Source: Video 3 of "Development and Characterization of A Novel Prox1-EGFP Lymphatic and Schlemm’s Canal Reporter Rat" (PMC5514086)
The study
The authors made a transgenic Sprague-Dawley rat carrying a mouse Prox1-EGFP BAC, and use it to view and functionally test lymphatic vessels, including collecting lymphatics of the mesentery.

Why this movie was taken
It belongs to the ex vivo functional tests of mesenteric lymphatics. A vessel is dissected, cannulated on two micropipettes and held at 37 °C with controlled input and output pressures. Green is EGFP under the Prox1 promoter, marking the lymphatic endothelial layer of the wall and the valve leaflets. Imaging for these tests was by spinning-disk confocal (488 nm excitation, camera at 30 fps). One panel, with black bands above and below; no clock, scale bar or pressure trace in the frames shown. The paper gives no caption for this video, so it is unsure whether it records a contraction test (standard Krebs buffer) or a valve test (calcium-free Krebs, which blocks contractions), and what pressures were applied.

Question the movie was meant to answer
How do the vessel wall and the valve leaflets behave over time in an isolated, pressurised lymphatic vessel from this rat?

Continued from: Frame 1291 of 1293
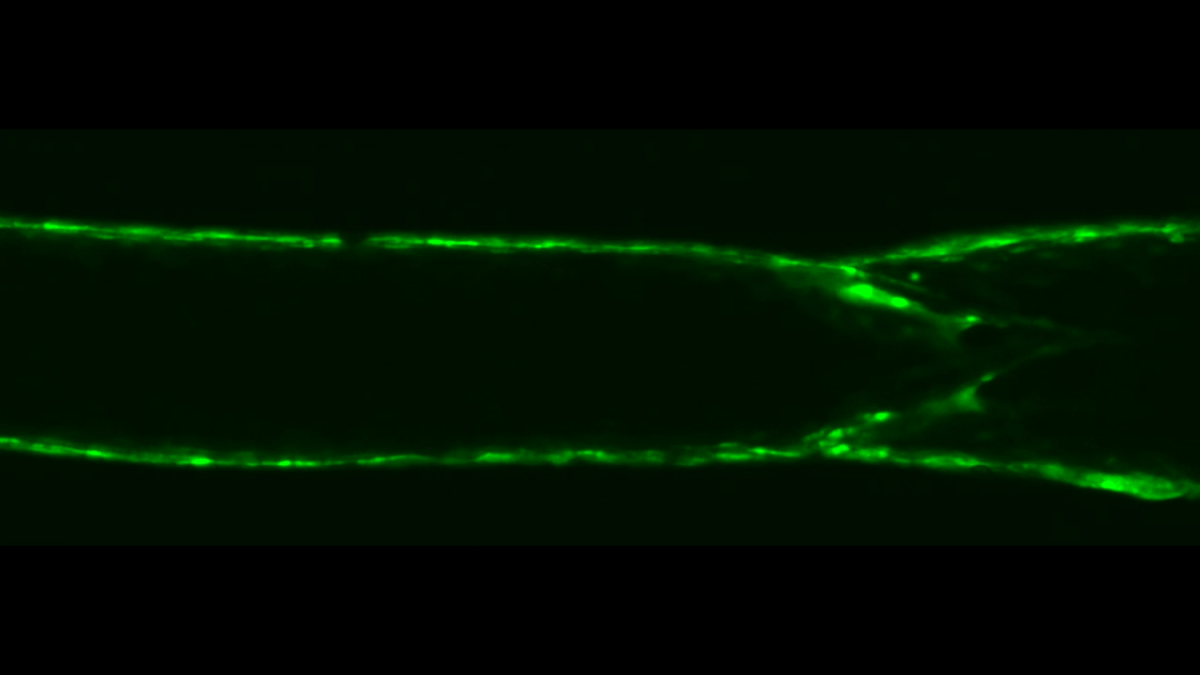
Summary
A mesenteric collecting lymphatic relies on one-way valves. Forward pressure parts the two endothelial leaflets, and back-pressure fills the sinuses behind them and presses them together. Muscle normally supplies the pressure, but here the visible wall never contracts.

The valve begins open in a distended vessel. It closes three times, at about 12, 26 and 39 s (frames 376, 793 and 1180; times assume 30 fps). Before each closure both leaflets creep inward for seconds with gathering pace, then swing together within roughly half to two thirds of a second. Once in contact they go on bowing upstream without everting and stay apposed for roughly 1.5 to 2 s. While they are shut, the sinus widens by 1 to 1.5% and the upstream vessel narrows by about 0.3%.

Each opening takes about 0.2 s, at 14.6, 27.7 and 41.2 s (frames 439, 832 and 1237), as the sinus shrinks back. The leaflets overshoot their open pose and settle within about half a second. Stretched leaflets probably recoil as back-pressure drops, perhaps helped by forward flow. The movie ends with the valve open, close to its starting pose.

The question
The movie answers much of this. The leaflets remain mobile and close and reopen reversibly through three similar cycles. Open poses (frames 1, 439 and 1291) and closed poses (frames 793 and 1180) match closely, and frames 826 and 1231 show loaded leaflets that do not prolapse. The wall is passive: it shows only small changes that follow the valve.

This is most likely a valve closure test at high pressure. The study's supplement describes raising output pressure slowly until the valve closes, three times, first at low pressure and then from a higher baseline that expands the vessel, where a larger pressure gradient is needed for closure. A companion movie of what appears to be the same vessel, with the same gap in its labelled wall, also shows three closures, but its upstream segment is about 18% narrower. Another shows the vessel contracting every 4 to 6 s to about half its width. So it can contract, and would have done so visibly here had it been active.

The opposite wall changes suggest that the closed valve holds back most of the outflow pressure. In mouse lymphatics, upstream pressure similarly rises with backflow, then drops when the valve shuts (PMC11343601). Without pressure or flow records, the movie cannot give the closing threshold or exclude a small leak.

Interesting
1. The free part of the leaflet with the large bright cells travels over half as far again as its partner's in every closure and overshoots about twice as far on opening, although the two cover their paths nearly in step. It may be longer or more compliant. The asymmetry is clear in this plane; its cause is a guess. Fast volumetric imaging, matrix staining and recordings from more valves would test it.

2. Both leaflets move beyond their resting pose after all three releases, then sag back within about half a second (frames 439 to 460, 832 to 853 and 1237 to 1252). A brief forward surge could do this, as could recoil. I am sure of the movement, less of the cause. Tracer beads with synchronised pressure records, and slower pressure release, would separate these.

3. A thin labelled strand runs from this leaflet's base into the sinus and stays nearly still while the leaflet swings away (frames 793 and 1180). The small body near its end shifts slightly downstream at each closure and returns at each opening. The strand may be a fixed attachment edge or a fine tether. I am fairly sure it is separate in this plane, unsure what it is. Z-stacks with endothelial and matrix markers would identify it.

